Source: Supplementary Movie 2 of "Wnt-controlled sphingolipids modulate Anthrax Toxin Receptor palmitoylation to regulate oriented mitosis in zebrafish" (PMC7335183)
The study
The authors ask whether membrane lipids, in particular sphingolipids, and Wnt signalling play a part in how dividing epiblast cells orient their divisions during zebrafish gastrulation.

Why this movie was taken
It belongs to a set comparing divisions in wnt5 knock-down embryos with and without added sphinganine, a sphingolipid precursor. From the order in which the text cites the movies, this one should be a wnt5a morpholino-injected embryo also given sphinganine (0.5 nl of 10 µM); the file's own caption does not say so. Dorsal epiblast cells of a live embryo at about shield stage (around 6 h post fertilization) are imaged by confocal microscopy. The single grey channel is H2A-GFP (histone), which labels chromatin and was used to follow chromosome separation at anaphase. Animal pole is up, so the animal-vegetal axis is vertical. Double-headed white arrows, added by the authors, mark division axes. Methods give z-stacks every 2 min for division movies; no clock or scale bar is visible in the frames supplied.

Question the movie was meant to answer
How are the divisions of these cells oriented relative to the animal-vegetal axis under this treatment?

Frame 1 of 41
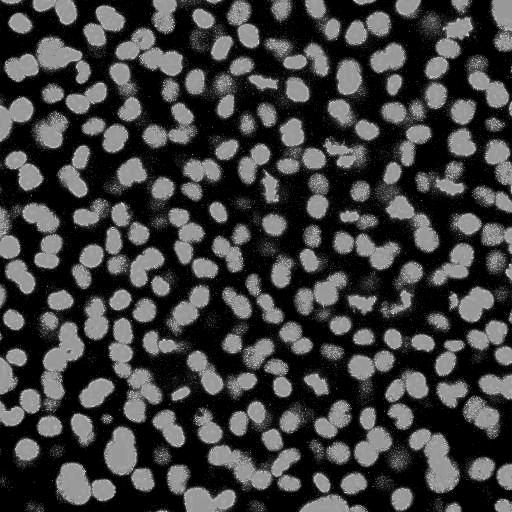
Dorsal epiblast cells at the onset of gastrulation are cycling asynchronously here, with most in interphase and a minority in mitosis. H2A-GFP marks chromatin only, so spindles and cell borders must be inferred. Smooth oval nuclei fill most of the sheet, while scattered jagged, compact bars are condensed chromosomes, several probably aligned as metaphase plates. The spindle normally lies perpendicular to its plate, and the plates already point differently: one near the upper middle lies across the animal-vegetal axis, predicting division along it, whereas another just below runs along the axis. Spindles can still rotate before anaphase, so these are only predictions. The much larger nuclei probably belong to the enveloping layer or the yolk syncytium; touching nuclei may be recent sisters or cells overlapping in depth.

In other work, dorsal epiblast cells tend to divide along the animal-vegetal axis, using Wnt/planar polarity signalling to position the spindle, probably through cortical anchors that pull on astral microtubules. Wnt5a is presumably depleted in this embryo and sphinganine supplied, testing whether a sphingolipid precursor can restore orientation when the Wnt cue is weakened. No anaphase is clearly resolved yet, so orientation cannot be judged.

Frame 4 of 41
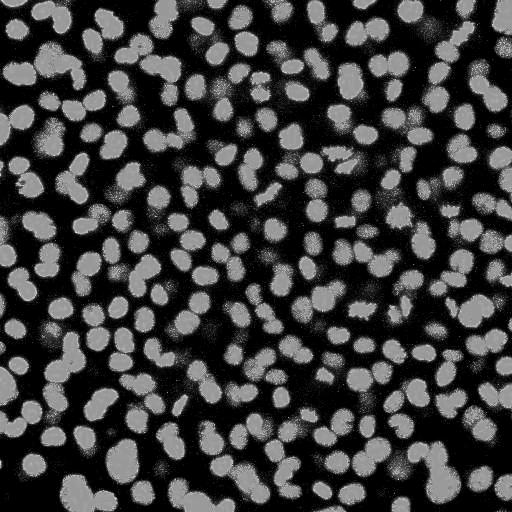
Some cells are now passing from metaphase into anaphase, giving the first readable divisions, and other spindles are still turning. In the lower middle, the tilted plate has split into two H2A-GFP-labelled chromatid sets, which moved well apart on an axis roughly 20° from animal-vegetal. That is closer to the body axis than its initial plate predicted, so its spindle probably turned before or as the chromatids separated. The transverse plate near the upper middle has divided almost exactly along animal-vegetal, as predicted, and so has another transverse plate toward the right edge, whose animal set overlaps a neighbouring nucleus. The plate just below the upper-middle one, first nearly parallel to the body axis, has swung by about 60° without splitting, now predicting a more animal-vegetal division.

Uneven cortical pulling on astral microtubules, probably by dynein, could supply this torque. Turning is not uniformly favourable: the jagged plate near the upper right edge now predicts a more transverse division. Three clear anaphases fit animal-vegetal bias, but cannot establish rescue by sphinganine.

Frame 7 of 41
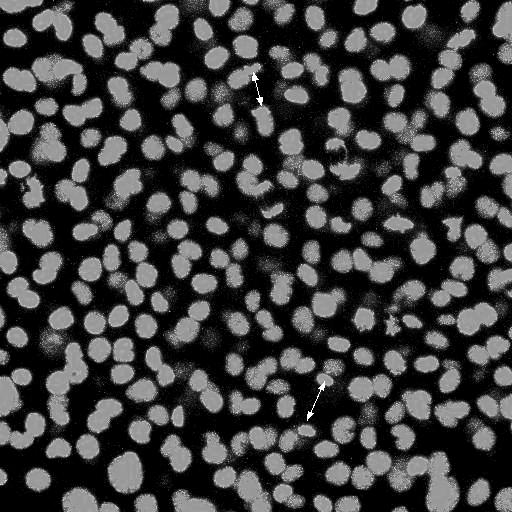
The first divisions are finishing while two more cells enter anaphase. The upper-middle cell has more than doubled its chromatid separation, probably through spindle elongation; the authors mark its axis about 14° from animal-vegetal, so it tilted slightly. The lower-middle sisters, marked at about 25°, are becoming smooth and compact, consistent with telophase reassembly of nuclei. The plate that had been swinging turned a little further, loosened into a disc, then split into two curved sets about 25° from animal-vegetal, so turning before anaphase brought that division closer to the body axis. Above it and to the right, an unmarked transverse plate did the same and split roughly along animal-vegetal, with a thin H2A-GFP strand, probably a lagging chromosome arm, still reaching between its sets.

Other spindles are still settling. Right of centre, a broad jagged chromosome mass has narrowed into a transverse plate, predicting animal-vegetal division; vegetal to it, another bar has just broadened without splitting, probably loosening toward anaphase as those two plates did. Beside that cell, two facing bars drew slightly apart along a nearly transverse line, but one rounded up while the other stayed ragged, so they are doubtful sisters. The bias is therefore suggestive, not uniform, and rescue needs the matched knock-down.

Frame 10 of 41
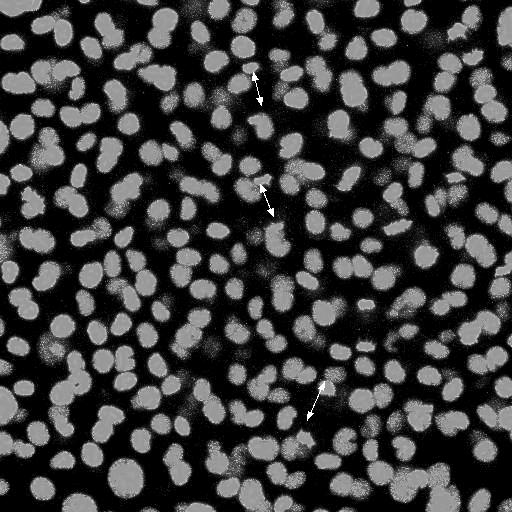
Several more cells have committed to anaphase, and these axes again favour animal-vegetal over transverse. The compact mass right of centre split almost exactly along the body axis; its chromatid sets nearly doubled their first gap, increasingly slowly, as expected when spindle elongation runs down. Near the upper right edge, a jagged plate loosened and then separated about 35° from that axis, while the third division is now marked at about 22°. The unmarked pair above it and to the right also moved apart, roughly along animal-vegetal.

In the lower-middle division, the sisters stopped separating and enlarged, consistent with chromatin decondensing in reforming nuclei. Anaphase entry remains asynchronous: the tilted plate right of centre has not split, and a ragged mass near the left edge remains unaligned, perhaps still attaching chromosomes. The growing bias fits preserved or restored spindle guidance, but sphinganine's contribution is untested here.

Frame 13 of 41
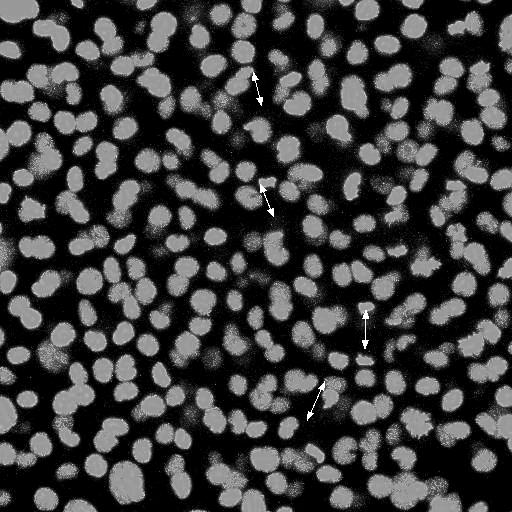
The division right of centre is completing anaphase almost exactly along the animal-vegetal axis, as the authors now mark. Its chromatid sets gained about a quarter in separation, mostly at first, then nearly stalled with the lower set beside a neighbouring nucleus. Spindle elongation has probably run its course, though crowding could also limit it. Above it, the tilted plate appears to have split: a small bar now lies vegetal to a partly overlapped partner, giving another roughly animal-vegetal axis.

New cells are entering mitosis: two large nuclei, one right of centre and one toward the lower right, changed from smooth to ragged, consistent with condensation and probable nuclear envelope breakdown. The ragged mass near the left edge remains unaligned. In the lower-middle division, the vegetal sister smoothed and pivoted but stayed compact, so I called decondensation too early there. The bias persists, but what sustains it remains untested.

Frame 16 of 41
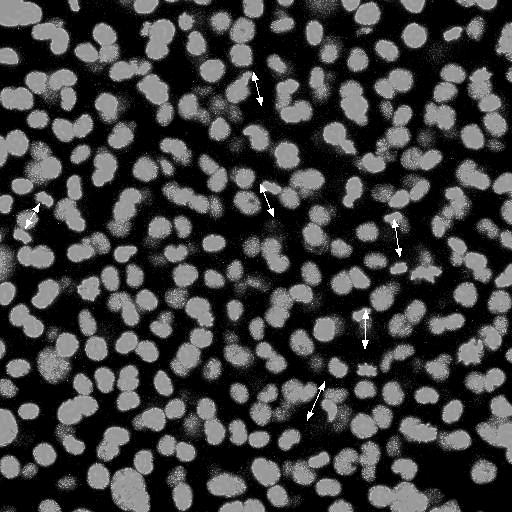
The straggler at the left edge has divided: its ragged chromosome mass, unaligned at frame 13, has separated into two compact H2A-GFP-labelled chromatid sets about 30° from the animal-vegetal axis. Its last attachments were probably made in this interval, releasing the spindle checkpoint, although no clean plate was seen. Right of centre, the split I inferred is confirmed and marked at about 9°; its sets moved roughly 40% farther apart, slowing by the end. The near-vertical division vegetal to it barely widened further, supporting completed spindle elongation.

The next cells follow. The two ragged nuclei have compacted into broad, mostly transverse bars, consistent with chromosomes congressing and predicting roughly animal-vegetal divisions. In the left half, a smooth nucleus became granular, then shrank into a lobed mass, probably passing through nuclear envelope breakdown. All six marked axes lie within about 30° of animal-vegetal, but the marked cells may be selected, and sphinganine's contribution still needs the untreated knock-down.

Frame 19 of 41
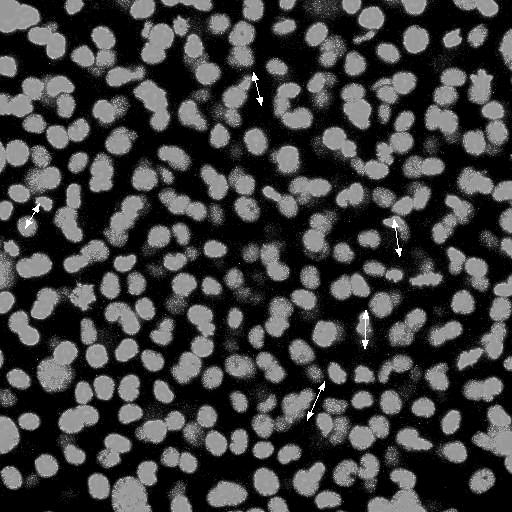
The next cells to divide are gathering their chromosomes into metaphase plates, with no new clear anaphase over this interval. Right of centre, a ragged mass flattened into a thin transverse bar, predicting division within about 10° of animal-vegetal. Toward the lower right, a rounder mass quickly narrowed into a plate predicting an axis about 30° off, and another broad bar vegetal to it tilts similarly the opposite way. Kinetochore microtubules have probably balanced the chromosomes between the poles, though these spindles may still turn. The lobed nucleus in the left half stays star-shaped without a plate, consistent with prometaphase.

At the left edge, spindle elongation probably continues: the H2A-GFP sets moved roughly 30% farther apart and their axis tilted to about 37°, beyond the 30° limit I gave. The two divisions right of centre have stopped widening, and the lower one's sister sets drew slightly closer, consistent with spindle disassembly or tissue crowding. The bias persists, with some spread.

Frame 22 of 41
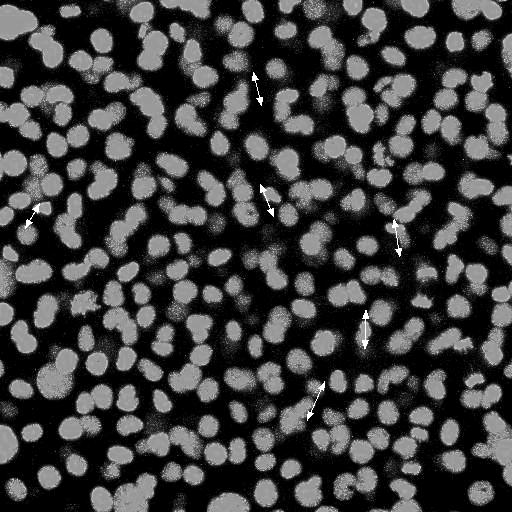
Three cells that had gathered their chromosomes into plates have now passed into anaphase almost together, all close to the animal-vegetal axis. Right of centre, the thin transverse plate held briefly, then split, and its H2A-GFP sets moved apart quickly along an axis about 8° off, as predicted. The lower-right plate separated at about 17°, and the broad bar vegetal to it at roughly 14° with the opposite tilt. Both had predicted about 30°, so their spindles probably turned late, before or during chromatid separation, although slight tilting in depth could change the measured angle. None of the three carries an author mark yet, so they partly ease my concern about selection.

Not every cell is ready. The star-shaped mass in the left half still lacks a clean plate, probably because its checkpoint is still waiting on attachments. Above and right of centre, a ragged mass elongated along the body axis could predict a transverse division. The bias strengthens, but rescue by sphinganine still needs the untreated knock-down.

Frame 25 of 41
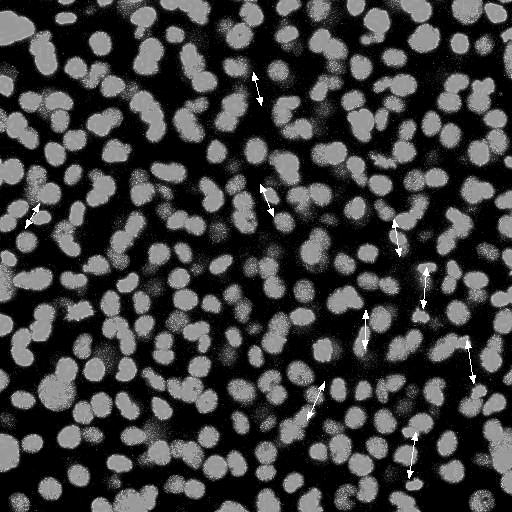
The three cells that entered anaphase together are driving their chromatids toward opposite poles along the animal-vegetal axis, now marked within about 10° of it. In the division right of centre, the H2A-GFP sets moved about two-thirds farther apart, fastest at first, as expected when spindle elongation slows late in anaphase. At the left edge, the sister sets stopped separating and became smoother and rounder, consistent with nuclei re-forming.

Two later cells are aligning their chromosomes. Above and right of centre, the ragged mass I thought might divide transversely has become a bar tilted about 25° from transverse, now predicting a more animal-vegetal division; spindle turning or continuing congression could explain this. The star-shaped mass in the left half fluctuated, then gathered into a broad transverse bar, so its kinetochore attachments are probably nearly balanced.

Because the three divisions are now marked, they no longer ease my selection concern. The bias persists, but its dependence on sphinganine remains untested here.

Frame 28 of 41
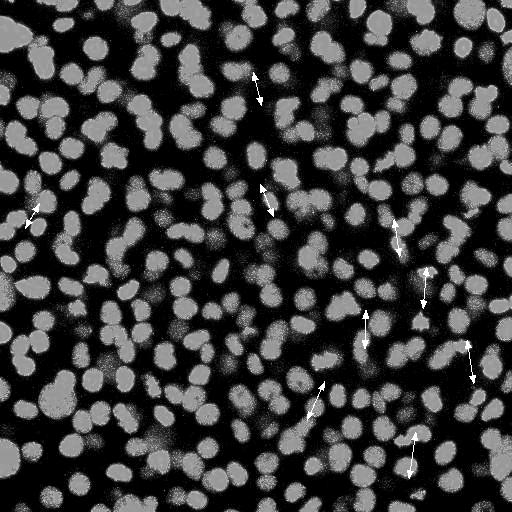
The cell in the left half that had still been aligning has now divided, its chromosomes separating soon after they formed the transverse bar. Its last kinetochore attachments had probably just satisfied the spindle checkpoint. The bar loosened, then split into two H2A-GFP sets almost along the animal-vegetal axis, now about 15-20° off it. It began condensing later than the three cells before it and needed about as long, so it was late rather than clearly slow. The vegetal set has faded, so the spindle may also tilt in depth, which this view cannot measure. No author mark is on it yet.

Above and right of centre, the tilted plate has not split; it swung through transverse to about 40° the other way, so its spindle is probably still turning and my improving prediction was premature.

The three recent anaphases barely widened further, consistent with spindle elongation ending. More cells are entering mitosis: a round nucleus right of centre became a ragged, mostly transverse mass, and a narrow nucleus in the lower left became jagged. The bias persists; its cause remains untested here.

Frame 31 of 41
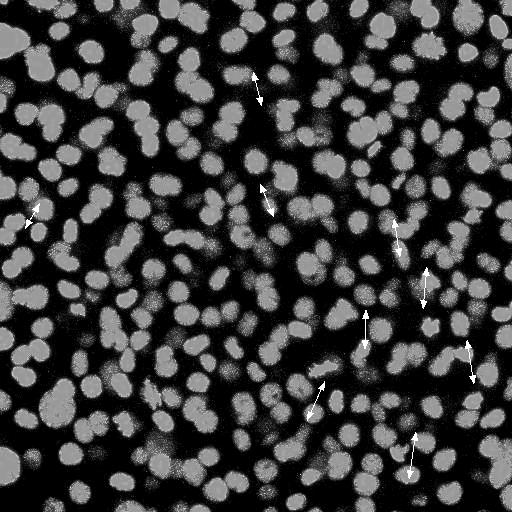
The cell above and right of centre has entered anaphase, and its spindle kept the oblique orientation it had reached instead of turning back toward the body axis. Its plate loosened, then split into two thin, parallel H2A-GFP sets about 40° from animal-vegetal, as the tilt at frame 28 predicted. Late turning therefore does not always correct the spindle; its cortical cue may be weak, or neighbours may constrain it.

Right of centre, a ragged mass has narrowed into a bar tilted about 20° from transverse, predicting a fairly animal-vegetal division. Other cells are earlier: a nucleus near the upper right edge became spiky, consistent with condensation and nuclear envelope breakdown. Two in the lower left grew more jagged without clean plates, probably in prometaphase, so their axes are not yet readable.

In the earlier near-vertical division toward the right, the sister sets drew slightly closer, consistent with spindle disassembly. The bias persists, with wider spread.

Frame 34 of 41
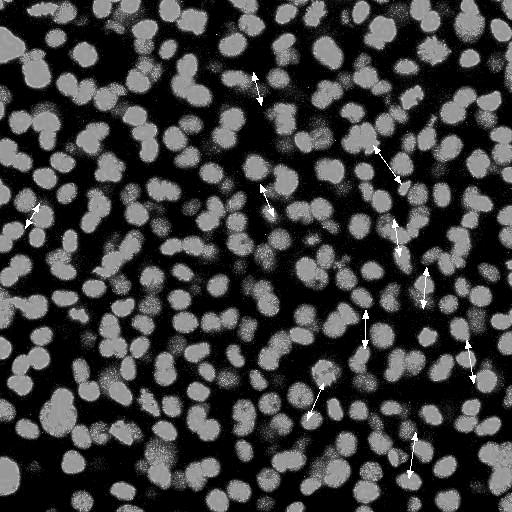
The oblique division above and right of centre is moving its chromatids apart without turning far toward the body axis. Its H2A-GFP sets are roughly a quarter farther apart, most of it early, as expected from anaphase movement with spindle elongation, although the animal set now merges with a neighbouring nucleus and its place is approximate. The authors mark the axis at about 36°, the most tilted mark so far.

Right of centre, the bar I expected to divide fairly animal-vegetal steepened to nearly 30° from transverse, then swelled into a round, granular disc with dark gaps. Several plates here loosened this way just before splitting, so the cell is probably starting anaphase; a brief tip of the plate toward face-on, or a nucleus at another depth, could add to the round outline.

In the lower left, a jagged mass tightened into a bar about 35° from animal-vegetal, predicting a more transverse division if its spindle holds. The spiky nucleus near the upper right edge still lacks a plate, consistent with prometaphase. Bias remains among completed divisions, but spindle guidance looks imperfect, and sphinganine's contribution remains untested here.

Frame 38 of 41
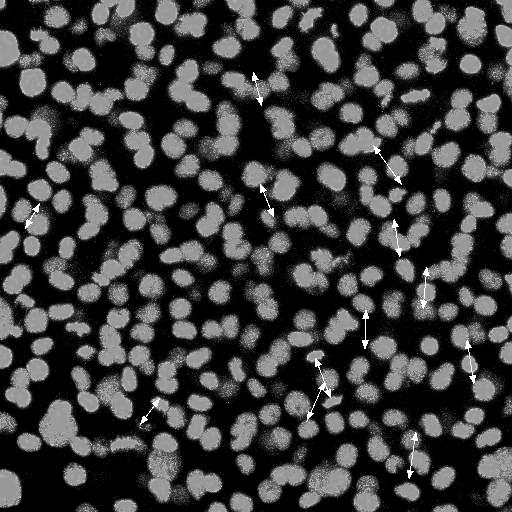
Several more cells have divided, all closer to the animal-vegetal axis than to transverse. Right of centre, the granular disc split into two H2A-GFP sets that nearly doubled their first gap, slowing as they went; the authors mark the axis about 19° from animal-vegetal, so the disc was anaphase onset. Near the upper right edge, the spiky nucleus flattened into a broad transverse band, rounded up, then split within about 10° of the body axis; it carries no author mark.

In the lower left, the bar turned nearly parallel to the body axis, opened into a granular cluster, then separated at about 45° and swung to about 35° rather than dividing transversely. Its spindle probably rotated late, perhaps through depth, since the vegetal set is faint. An unmarked pair at the left edge is also separating, roughly animal-vegetal.

Two further cells, one beside that lower-left division and one toward the upper right, have narrowed their chromosomes into transverse plates, predicting animal-vegetal divisions. Spindle guidance looks effective but loose; whether sphinganine supports it still needs the untreated knock-down.

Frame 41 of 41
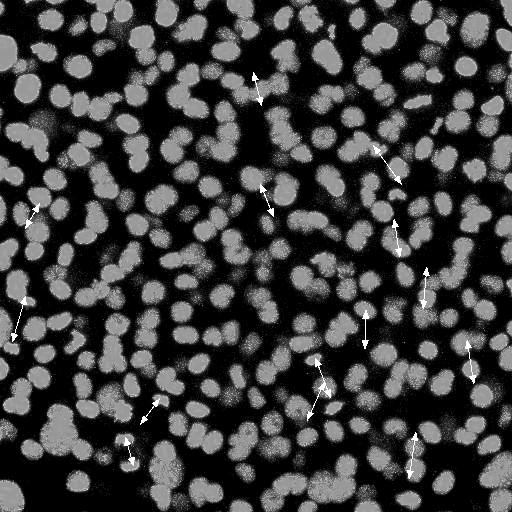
Two more marked divisions lie close to the animal-vegetal axis as the movie ends. In the lower left, the transverse plate held briefly, then split into two H2A-GFP sets that moved roughly half again farther apart, marked about 16° off, as predicted. The left-edge pair is confirmed and marked at about 16°. The unmarked pair near the upper right edge also moved well apart, still near the body axis.

Animalward of the lower-left divisions, the compact animal daughter of the earlier unmarked division in the left half has bent into a crescent and swung, probably reshaping as its nucleus re-forms rather than setting a new spindle. Toward the upper right, one plate stays nearly transverse and unsplit, while a thin, steep bar just vegetal to it could predict a transverse division.

All 14 marked axes lie within about 37° of animal-vegetal, averaging near 18°, whereas randomly oriented in-plane divisions would spread to 90°. Spindle guidance is therefore probably preserved or restored in this embryo, with late turning helping some cells but not all. Mark selection and tilt in depth limit that reading, though the unmarked divisions lean the same way; attributing it to sphinganine requires the matched wnt5 knock-down without it.

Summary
Dorsal epiblast cells divide asynchronously as gastrulation begins. H2A-GFP shows chromosomes condensing, gathering into plates and separating into sister sets, from which spindle direction is inferred. If each frame is one 2-min stack, the movie lasts about 80 min, although no clock confirms this.

The first anaphases appeared at frames 2-4 (~2-6 min), with more by frames 7-14. Three cells separated almost together at frames 20-21 (~40 min), one in the left half at frames 26-27, an oblique one at frame 29 (~56 min), and several more at frames 35-40. Plates usually loosened into a disc just before splitting. Sister sets moved fastest at first, then stalled and smoothed as nuclei probably re-formed.

Several plates turned before anaphase, often toward the animal-vegetal axis but sometimes away. The authors report from earlier work that these spindles start randomly oriented and reach the axis by episodes of directed rotation. Cortical motors pulling on astral microtubules could supply this torque; in other work, Wnt/planar polarity signals align early gastrula divisions (PMC5319674). Neither motors nor signals were seen here.

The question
Most resolved divisions lie near the animal-vegetal axis. All 14 marked axes in frame 41 fall within about 37° of it, averaging about 18°; random in-plane axes would average 45°. Frames 10, 22, 31 and 41 show this best. The most tilted marks are the oblique division above and right of centre, one in the lower left, and the left-edge division marked first, each about 30-37° off. At least five unmarked divisions (right edge, frame 3; above and right of the third marked division, frame 7; upper right edge, frames 9 and 38; left half, frame 27) also lie within about 35°. A possible near-transverse pair at frame 7 was never confirmed.

The authors do mark transverse divisions elsewhere in this set: Supplementary Movie 1 has 15 marks averaging about 38° and reaching about 75°, and Supplementary Movie 3 has many steeper than 50° from vertical. Their treatments are not stated here and their axis is assumed vertical, so they show only that such scatter occurs and gets marked.

The movie answers the orientation question fairly clearly for this embryo, limited by unseen depth tilt. It answers only partly for treatment: rescue by sphinganine needs an identified, matched knock-down, and the treatment itself is inferred.

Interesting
Spindles turn late and imperfectly. One plate swung about 60° before dividing near the axis (frames 1-7), whereas another entered anaphase and stayed about 40° off (frames 28-31). In frog epithelium, spindles rotate, then oscillate, and anaphase follows poles reaching their final axis (PMC5839792); here anaphase evidently does not wait for full alignment. I am fairly confident of turning, less so of its cause. Faster 3D imaging of spindles and membranes, with dynein or its cortical anchors perturbed, would test this.

Mitotic timing looks steadier than orientation. About eight cells took roughly 8-12 frames from ragged or granular chromatin to splitting, including the star-shaped cell (about 11, frames 15-26), so mitotic delay does not obviously explain which spindles align. Confidence is moderate, since onset is judged by eye; kinetochore and checkpoint reporters could test it.

Axes on the left and right often lean toward each other animalward, with exceptions. Cells may follow meridians converging on the animal pole, so some apparent scatter could be embryo curvature. Confidence is low with 14 divisions; remeasuring angles against each cell's local meridian in 3D would test it.

